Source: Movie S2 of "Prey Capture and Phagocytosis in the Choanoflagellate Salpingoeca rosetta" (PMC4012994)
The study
The authors use live light microscopy and electron microscopy to examine the feeding structures of S. rosetta, a bacteria-eating single-celled relative of animals, and how it handles prey. They compare solitary thecate cells, which attach to a surface by a secreted goblet-shaped theca, with free-swimming rosette colonies. Each cell has one apical flagellum surrounded by a collar of actin-filled microvilli.

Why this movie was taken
It is part of the basic live description of thecate cells in cultures with prey bacteria. It is a single-panel DIC time-lapse of one live thecate cell, with no fluorescent marker and no stated treatment. The printed clock (hh:mm:ss) runs from 00:02:30 to 00:04:59; with 150 frames this is about 1 s per frame. No scale bar is given. The frames are labelled "Proterospongia Sp Col- sup" and dated 02/04/08; the paper does not explain this label. The movie was identified from the caption and file order; no movie number is printed in the frames.

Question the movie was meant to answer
Does material move in, on or around the cell body, collar and flagellum during the recording, and if so where and when?

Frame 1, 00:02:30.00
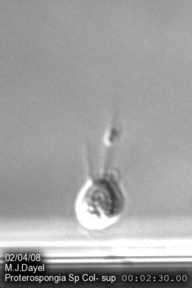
This choanoflagellate is a sessile suspension feeder, held by its theca near the surface below, with its apical pole facing open water. In choanoflagellates generally, the beating flagellum drives water away from the cell apex and draws replacement water between the actin-filled microvilli, which trap bacteria and then carry them toward the cell body to be phagocytosed [PMC10770216]. The recording tests whether material makes any of these moves, and when.

Two faint lines of unequal length rise from the apex. The shorter one leans outward from one shoulder for about one cell diameter and is a side of the collar in optical section. The other rises from nearer the middle of the apex, roughly twice as far, so it is more likely the flagellum, or the blurred space it beats through, than the opposite collar side, which is unresolved. A dense particle, probably a bacterium or small clump, lies over this axial line, well above the cell body, consistent with captured prey not yet taken in or with material passing. On the shoulder away from the visible collar side, a small rounded projection rises near the collar base. It could be a phagocytic protrusion, a membrane bleb or an adhering particle. The cytoplasm is packed with granules and rounded compartments, some perhaps food vacuoles, though DIC alone cannot identify them.

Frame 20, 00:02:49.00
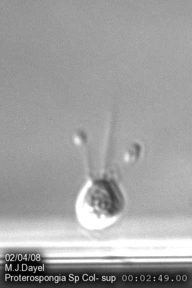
The choanoflagellate is meeting a rapid turnover of particles around its collar, but none visibly moves down to the base to be engulfed. The particle over the axial line at the start had left within about 2 s, which weakens my earlier reading of it as captured prey. Blurred particles then appear beyond the cell's shoulder, and by 2:40 the collar is clear. One arrives at the opposite collar edge at 2:43, shifts outward by 2:44 and is gone by 2:47; a smaller one is there at 2:49. Another stays beyond the shoulder from 2:44 onward. Flow driven by the flagellum probably carries bacteria past and through the focal plane, though their own swimming could contribute.

The shoulder projection persists but changes contour, becoming taller and less rounded. That favours a flexible membrane extension over a rigid adhering particle, though focus could contribute. Inside the steady cell outline, granules and compartments rearrange, suggesting cytoplasmic transport or slight turning of the cell; no new vacuole can be linked to ingestion.

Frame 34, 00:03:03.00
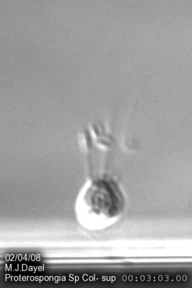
The choanoflagellate keeps its collar deployed through another wave of particles, but none visibly reaches the base for engulfment. The particle by one collar edge has gone by 2:51, whereas the one beyond the shoulder lingers, changes shape by 2:54 and is gone by 2:58. That pause is not simple passive sweeping: swimming bacteria, slow eddies or a tether outside the focal plane could cause it. After a clear spell, several elongated, probably bacterial particles lie across the upper collar at 3:03. Flagellar flow may have delivered them, but one view cannot distinguish contact from overlap in depth.

The shoulder projection is lower and fainter by 3:03, having enclosed no visible prey. This fits a flexible membrane extension partly retracting, though focus drift could contribute. Inside the still-steady cell, granules give way to a ring-like profile from about 2:58, probably a compartment shifting into focus; it may be a food vacuole or another organelle, with no link to a meal seen here.

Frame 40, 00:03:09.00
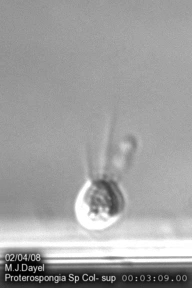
The choanoflagellate seems to have held prey-sized particles against its collar for several seconds, then lost them without engulfing any. Those on the upper collar keep much the same height through 3:06 while shifting and turning. The central group is gone at 3:07 and the one at the collar edge by 3:08. This dwell favours contact over the chance overlap left open earlier, probably suction by flagellar flow or weak adhesion to microvilli. None visibly descends to the base, so detachment, swimming or leaving focus fits better than ingestion. A blurred streak well beyond the apex at 3:08 could be released material carried outward, but it cannot be linked to them.

Another particle lingers beside the collar from 3:05; at 3:09 a second lobe lies closer to the shoulder, either a new arrival or the same body reoriented. The low shoulder projection does not visibly enclose it. Inside, the ring-like profile breaks up and bright, rounded granules appear near the cell's base, probably by cytoplasmic transport or slight turning, not a traceable meal.

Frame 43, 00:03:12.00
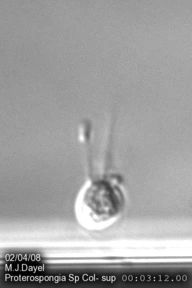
The choanoflagellate now has a new probable bacterium at the outer edge of its collar, while its opposite shoulder carries a pronounced hooked projection. The two-lobed particle beside the collar stays until 3:10, its lower lobe extending toward the shoulder, and is gone by 3:11. The hook appears in that same second, at the collar base where only low bumps had remained, and persists at 3:12. The membrane extension may have risen again, perhaps by actin-driven protrusion, or part of the particle may have settled there. The arch resembles an early phagocytic protrusion, but no prey is seen being enclosed, and a focus change could exaggerate its sudden appearance.

The new rod-shaped particle keeps its height along the collar from 3:11 to 3:12 while turning more upright, consistent with brief capture by flagellar suction. A blurred body near that shoulder at 3:10 cannot be linked to it. Granules near the cell's base rearrange again, most clearly by 3:12, with no traceable new food vacuole.

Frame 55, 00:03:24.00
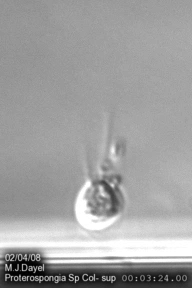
The choanoflagellate now brings one small rounded body down its collar and holds it near the base, the first inward movement seen here and a plausible prey capture. Only a faint smudge lies beside the axial line at 3:12. At 3:13 a small ring-like body stands out well above the apex, and at 3:14 one with the same profile lies about a quarter of a cell diameter closer to the cell, where it stays through 3:24 while other particles come and go. A one-frame step cannot prove that they are the same body, but the matching profile favours it. Descent and then arrest resembles the known transport of trapped prey toward the cell, although suction could also draw it in and a mobile membrane bleb is possible.

The hooked projection just below it persists, which weakens my suggestion that a brief focus change exaggerated it. It grows more lobed by 3:24, as a flexible phagocytic extension might, but encloses no identifiable prey. The rod on the opposite collar edge is gone by 3:13, apparently without ingestion. A blurred particle beside the rounded body at 3:22 may be the sharper one higher along the collar at 3:24. Inside, compartments keep rearranging, with a bright one near the apex from about 3:14, not traceable to a meal.

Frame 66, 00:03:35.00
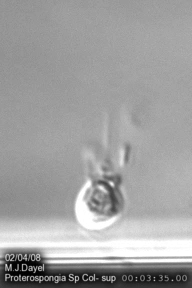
The choanoflagellate still holds the small rounded body low on its collar, now for about 21 s, without carrying it the rest of the way to the cell surface or engulfing it. After the quick step inward at 3:13 to 3:14, this arrest favours firm attachment over a passing encounter, although a membrane bleb remains possible. The hooked shoulder projection also persists without visibly closing around prey, so it is either a slow or stalled phagocytic extension or not one at all.

A sharp rod, almost certainly a bacterium, lies beside the collar by 3:27, turns upright by 3:30 and dips toward the hook at 3:32 to 3:34, but is higher again by 3:35. That reversal argues against steady transport down the microvilli. The rod sits about as far from the axial line as the visible collar side does on the other flank, so it may be resting on the collar side that is out of focus; swimming or eddying flow could also keep it there. On the opposite side, a blurred body gathers from 3:31, perhaps another arrival held out of focus. Inside, the granules rearrange and a bright crescent lies beneath the apex by 3:35, with no traceable new food vacuole.

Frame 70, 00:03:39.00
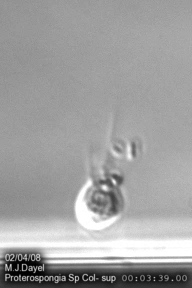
The choanoflagellate is remodelling the membrane at its collar base, while the small rounded body it had held low on the collar shifts outward and is lost. That body is still ring-like and in place through 3:37. At 3:38 its profile is a darker smudge about a sixth of a cell diameter farther from the cell, and by 3:39 no ring remains there. The last visible shift is outward, which fits loosening from the microvilli better than being drawn in and engulfed, though a focus change could hide its fate. A second, rounder particle appears farther out at 3:39, between the axial line and the rod; it may be the same body, but the step is too large to trace.

Over 3:38 to 3:39 the hooked shoulder projection contracts into a thicker, raised, rounded lobe, so the two changes coincide without any visible contact or closure. The axial line also swings toward that side by about a tenth of a cell diameter, perhaps a reorientation of the flagellum or the cell apex. The rod-shaped bacterium stays beside the collar, tilts at 3:38, then rights itself slightly farther out. Inside, the bright crescent beneath the apex shortens to a compact spot, probably a shifting compartment rather than a traceable new food vacuole.

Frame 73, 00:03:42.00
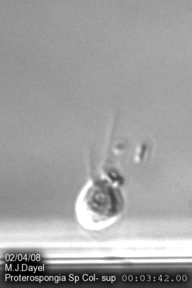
The choanoflagellate keeps remodelling the membrane at its collar base, where the raised shoulder lobe arches toward the collar by 3:41. By 3:42 it has become an elongated body with a bright, dark-rimmed centre. A phagocytic extension folding around prey could look like this, but the small rounded body lost at 3:39 may simply have come back into focus, now against the lobe. I see no prey entering and no seal with the cell, so the pale centre, which could also be a membrane fold, cannot be called a food vacuole.

The rod-shaped bacterium moves steadily outward, tilting as it goes, while the rounder particle stays nearer the collar and fades by 3:42. Their separation suggests they are not firmly joined; swimming or local flow could part them, and neither approaches the base. Inside, the bright spot beneath the apex dims and a concentric profile becomes clearer in the mid-cell, probably an existing compartment shifting through focus.

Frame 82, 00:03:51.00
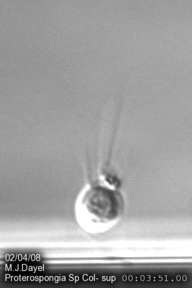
The choanoflagellate changes posture abruptly, and at the same moment its axial line opens into a wide band, probably the flagellum's beating seen from another angle. Up to 3:49 this line is narrow. At 3:50 it becomes a paler band with two edges, and by 3:51 it is about twice as wide, its edges swaying sideways together. Choanoflagellate flagella beat tens of times a second (about 43 Hz in a related species [PMC7616088]), so each exposure should blur many strokes into such a band. A turned beat plane or larger strokes would widen it, and a change of optical section could contribute. The cell's apex and base both drop toward the surface by roughly a tenth of a cell diameter from 3:49 to 3:51, so the cell has probably rocked on its attachment, which could itself turn the beat plane.

The lobed body at the collar base is carried down with the apex and looks more compact at 3:50 to 3:51. This is not transport down the microvilli, and a bright gap still separates most of it from the cell, with no sealed food vacuole. Slow phagocytic folding and prey stuck to the shoulder both remain possible. The two outer particles are gone by 3:45, without visible ingestion. The concentric mid-cell profile breaks into scattered granules, with no traceable meal.

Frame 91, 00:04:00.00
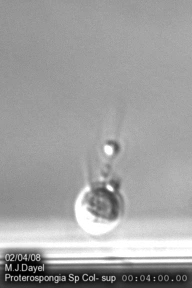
The choanoflagellate is probably releasing material from its collar base rather than taking it in. The lobed body changes little until 3:54. From 3:56 its upper part rounds up, and by 3:58 a constriction divides it from a smaller lobe that stays on the shoulder. At 3:59 the upper part has lifted clear of that lobe, and at 4:00 it is a smooth, round body about 0.4 of a cell diameter higher, with small beads between it and the cell. The steps link up, so this is very likely one body accelerating outward along the axial band.

The outward direction argues against my earlier idea of slow phagocytic folding for this part. The slow separation followed by a fast rise suggests an attachment giving way, after which flagellar flow could carry the body away; the wide, swaying band it follows fits an actively beating flagellum. The beads may be fragments or a stretched membrane tether. Egested waste, a shed membrane bleb or uneaten prey all remain possible, since no food vacuole is seen opening. The cell body keeps its lowered position, without visible shrinkage.

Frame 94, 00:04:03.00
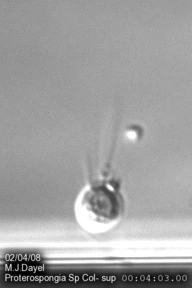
The choanoflagellate has now lost the rounded body from its collar, which supports release over ingestion. The body rises about half a cell diameter by 4:01, when it looks smeared, as if moving during the exposure. It then turns sideways, clearing the collar by 4:02, and slows to a small outward and slightly downward drift by 4:03. This path fits flagellar flow carrying the body along the collar and then leaving it in slower, possibly recirculating water. The beat itself is unresolved, and other currents could contribute.

The small beads stay at the collar base, and no thread visibly joins them to the body. That weakens my stretched-tether idea: they are more likely residual material or local membrane, at the foot of a line that may be a collar side or the flagellum. The smaller shoulder lobe also stays put. With no vacuole seen opening, egested waste, a shed bleb and rejected prey remain possible.

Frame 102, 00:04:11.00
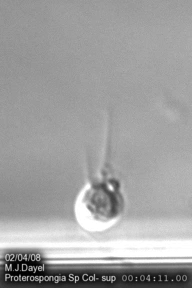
The choanoflagellate loses the released body, and a moment later its axial line closes from a wide band back to a narrow one. The body drifts beside the collar until 4:05, and from 4:06 to 4:08 it jitters near the outer end of the band, smearing at 4:07. At 4:09 it is already leaving, yet the band is still wide and leans as before. At 4:10 it has moved well over a cell diameter farther, far beyond the apex, and only then is the line narrow, gently curved and more upright.

The band opened at 3:50, before this body came free, and outlasted its departure, so pulling by the body does not explain its shape. More likely the flagellum's strokes again lie edge-on to view or have become smaller, although a focal shift could contribute. The jitter fits a body buffeted by the flagellum's tip or briefly snagged on a sticky thread, and the fast exit fits the flagellar stream. The faint streak at 4:11 cannot be matched to it.

The beads remain, and the shoulder lobe rounds into a tighter hook without visibly enclosing prey. Granules shift inside, but no vacuole is seen opening.

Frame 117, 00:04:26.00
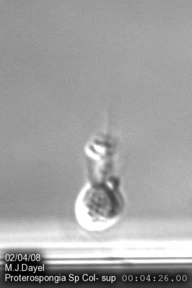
The choanoflagellate goes from a quiet, open collar to one abruptly loaded with material. Until 4:21 the collar, beads and shoulder hook barely change; one probable bacterium appears beside the collar at 4:14, and a blurred body well beyond the apex at 4:16 may be the same one, passing uncaptured.

At 4:22 a diffuse swelling appears within a second just above the apex, around the beads and between the collar side and the axial line, and it holds there through 4:25. At 4:26 a large clump with dark, rod-like bars lies across the upper collar, directly above the swelling, which stays. The bars suggest clustered bacteria, which flagellar flow could have drawn in and pressed against the microvilli. The base-first sequence, and the swelling's place inside the collar where water flows outward, fit release from the cell at least as well, but no clump is seen travelling from base to upper collar, the cell does not visibly shrink and no vacuole is seen opening.

The hook looks taller and more open by 4:26, without visibly enclosing prey. Inside, oblique dark granules stand out as the swelling appears and then rearrange, as before, with no shown link to it or to the clump.

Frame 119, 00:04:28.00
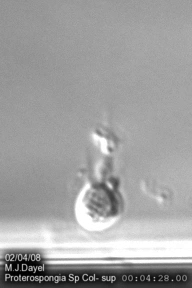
The choanoflagellate is failing to hold the clump against its collar, and some of the material is moving outward. At 4:27 the clump's rods shift and a rounded lobe stands out on one side. By 4:28 the whole mass has turned, narrowed and climbed by roughly a sixth of a cell diameter, leaving a clearer gap above the mottled material that stays over the apex. Rearrangement as it moves suggests loosely stuck bacteria or debris rather than a rigid body. Flagellar flow is probably pushing it outward, which weakens my reading at 4:26 that it was pressed in place on the microvilli. Release from the cell remains possible, but no vacuole is seen opening.

Two new bodies appear at 4:28, one beside the collar base and a curved one well beyond the hook. Inflow may be bringing them, but neither can be traced to the clump. The hook holds its shape and encloses nothing visible, while oblique granules stand out again inside the cell.

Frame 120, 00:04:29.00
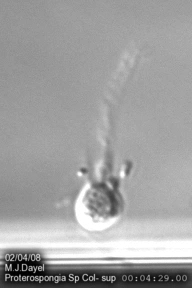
The choanoflagellate loses the clump in a fast outward jet, while probable bacteria gather beside its collar base. After only a slow climb at 4:28, the clump is replaced by a faint streak about two cell diameters long, running from the upper collar well beyond the apex and bending to one side. This is probably the clump smeared by motion during the exposure; the streak looks too broad to be the flagellum alone. The slow start and sudden departure suggest weak adhesion giving way to flagellar flow. The mottled material over the apex stays, so it was not firmly joined to the clump.

The small body beside the collar base sharpens in place, and a rod appears just outside the hook. The rod may be the curved body from 4:28, which now looks like a motion trail, carried inward. Axial outflow with lateral arrival fits the known feeding current, though swimming could contribute. Neither particle is visibly engulfed. Inside, the oblique granules break into rounded spots, with no traceable vacuole opening.

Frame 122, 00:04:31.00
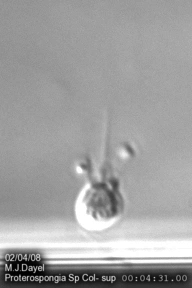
The choanoflagellate has cleared the clump from its collar, but one probable bacterium stays low at the collar's outer edge. The outward streak is gone by 4:30, as expected if it was motion blur from the departing clump. The narrow axial line seen since 4:10 is uncovered again, unchanged in place and width, so the clump left without lasting displacement of the probable flagellum.

The small body beside the darkened collar side keeps nearly the same height through 4:31. A paler area surrounds it from 4:30, so a second, out-of-focus body may share the spot. That fits suction or adhesion to microvilli, with no descent toward the base.

The rod near the hook instead moves outward and away, blurring and turning. This weakens my 4:29 reading of inward delivery; swimming or an eddy fits better. The bright material over the apex fades by 4:31, perhaps dispersing or leaving focus. The hook is unchanged. Inside, oblique granules become short bars near the cell's base, with no traceable vacuole formation or release.

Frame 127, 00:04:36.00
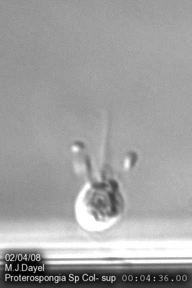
The choanoflagellate holds probable bacteria at two levels of one collar side while another touches down near the opposite shoulder and leaves uneaten. At 4:32 a sharp rounded body sits near the outer end of the darkened collar side, about a third of a cell diameter above where the earlier one lay, and it stays there through 4:36. A pale, blurred body remains at the old place throughout. Either the earlier particle climbed within a second and left a second one behind, or a new one landed near the microvillar tips. Both stay put, as adhesion or steady suction would hold them, and neither is carried to the base.

The earlier rod is gone by 4:32. A wavy streak at 4:33 may be a swimmer; a rod rests beside the shoulder hook at 4:34 to 4:35, then moves outward by 4:36. The hook becomes more compact and its bright gap narrows, but it encloses no visible prey.

The long axial line stays narrow and almost fixed. Since the same line opened into a swaying band from 3:50 to 4:09, this fits a flagellum now beating edge-on to view, or pausing, better than a rigid collar side. The concentric mid-cell profile returns, with no traceable new vacuole.

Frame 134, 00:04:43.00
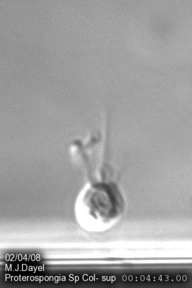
The choanoflagellate takes the shoulder hook back into its smooth outline, the first change here that could be the end of an uptake. The hook still stands out at 4:39; at 4:40 a continuous dark band runs under the apex in its place, with a bright crescent just inside. Retraction of an empty membrane extension would look much the same. A slight turn of the cell could also hide the hook, since an opposite collar side and a rounded arch beside the axial line become clearer. The crescent dims by 4:43, so I cannot call it a new food vacuole.

The rod beside the collar hovers until 4:40 and is gone by 4:41, without reaching the base. The particle near the microvillar tips stays attached. The blurred body held lower on the same collar side since 4:30 is still there at 4:42, when an irregular body appears beside it; by 4:43 the blurred body has almost gone and the irregular one lies near the tips. The lower material was therefore probably the source, moved outward along the collar after about 12 s by flagellar flow, although release from inside the collar cannot be excluded.

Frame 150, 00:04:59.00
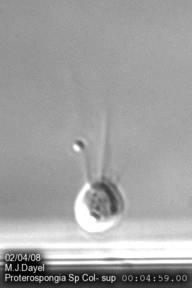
The choanoflagellate ends the recording with one probable bacterium still attached far out on its collar, neither carried inward nor eaten. That particle has stayed near the microvillar tips since 4:32. As the collar side beneath it becomes more upright, the particle remains at its end, which supports adhesion over suction alone; its sharper outline from 4:53 is probably a focus change.

The irregular body beside it turns more upright at 4:46 and is gone by 4:47, probably carried off by flagellar flow. Other particles appear beyond the axial line at 4:51 and against it at 4:55 to 4:56, but neither stays or visibly reaches the base. The axial line stays narrow, as it has since 4:10.

The arch at the collar base persists through 4:56, so the smoother outline at 4:43 did not mark the end of membrane remodelling. It flattens from 4:57 toward the shoulder without visible prey, consistent with retraction of a membrane fold, although focus could contribute. The concentric mid-cell profile gives way to granules by 4:56, with no traceable new food vacuole. Material moves repeatedly around the collar, but complete ingestion is never demonstrated.

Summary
This thecate choanoflagellate is a sessile filter feeder. In choanoflagellates generally, flagellar beating draws water through the microvillar collar, which traps bacteria and carries them toward the cell body to be phagocytosed [PMC10770216]. Here the cell repeatedly met probable bacteria but mostly lost them. Some stayed against the upper collar at 3:02–3:06. A small rounded body apparently stepped inward along the collar at 3:13–3:14, stayed near the base, then shifted outward and was lost at 3:38–3:39. Membrane or adhering material at the collar base formed a hook by 3:11 and a thick lobe by 3:39. Part of that lobe rounded up and separated at 3:56–4:00, lingered beside the collar and was gone by 4:10. From 3:50 to 4:09 the axial line, probably the flagellum, opened into a wide, swaying band. Material swelled above the apex at 4:22, a clump lay above it by 4:26, climbed at 4:28 and left as a streak at 4:29, consistent with outward flagellar flow. One particle stayed near the collar's outer end from 4:32 to 4:59, while the shoulder projection flattened. Granules kept rearranging inside, but no complete ingestion was visible.

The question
Partly answered. Material clearly moves around the collar: particles come and go throughout, a ring-like body apparently descends about a quarter of a cell diameter at 3:13–3:14, a round body moves outward at 3:58–4:10, and the clump climbs and leaves at 4:27–4:29. At the collar base, the hook and lobe change at 3:11, 3:38–3:42, 3:56–3:58 and 4:39–4:59. Inside the cell body, granules and compartments rearrange throughout, although slight turning or focus shifts could contribute. The probable flagellum moves as a whole: it widens about twofold and sways at 3:50–4:09, starting as the cell rocks toward the surface. One frame per second cannot resolve its beat, and no material is shown moving within or along its surface. No particle is followed into a food vacuole, and no vacuole is seen opening to release material.

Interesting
1. The particle near the collar's outer end stays for 27 s and remains there as that collar side becomes more upright; a blurred body lower down stays about 12 s before apparently moving outward. Microvilli may be sticky enough to hold prey without carrying it inward. I am moderately confident in attachment, but not in the mechanism. Labelled bacteria and membrane, imaged fast with the flagellum stalled, would separate adhesion from suction.

2. The axial line is narrow, becomes a two-edged swaying band for 20 s, then narrows again within a second. A turned or enlarged flagellar beat would do this; a change of optical section is the main alternative. The lobed body is freed, and lost, during this period, so a changed beat might help clear the collar. Confidence is moderate for the flagellum, low for the link. High-speed imaging of a labelled flagellum would test both.

3. The shoulder hook changes for over a minute without visibly taking prey. It could be a stalled phagocytic extension, idle membrane activity or stuck debris. In the study's other thecate-cell movie, similar lobes rise and retract at the apical shoulder, often without visible prey, which favours membrane activity. Confidence is low to moderate. Actin and membrane reporters, with and without bacteria and with actin inhibition, would test this; volume imaging could reveal hidden closure.

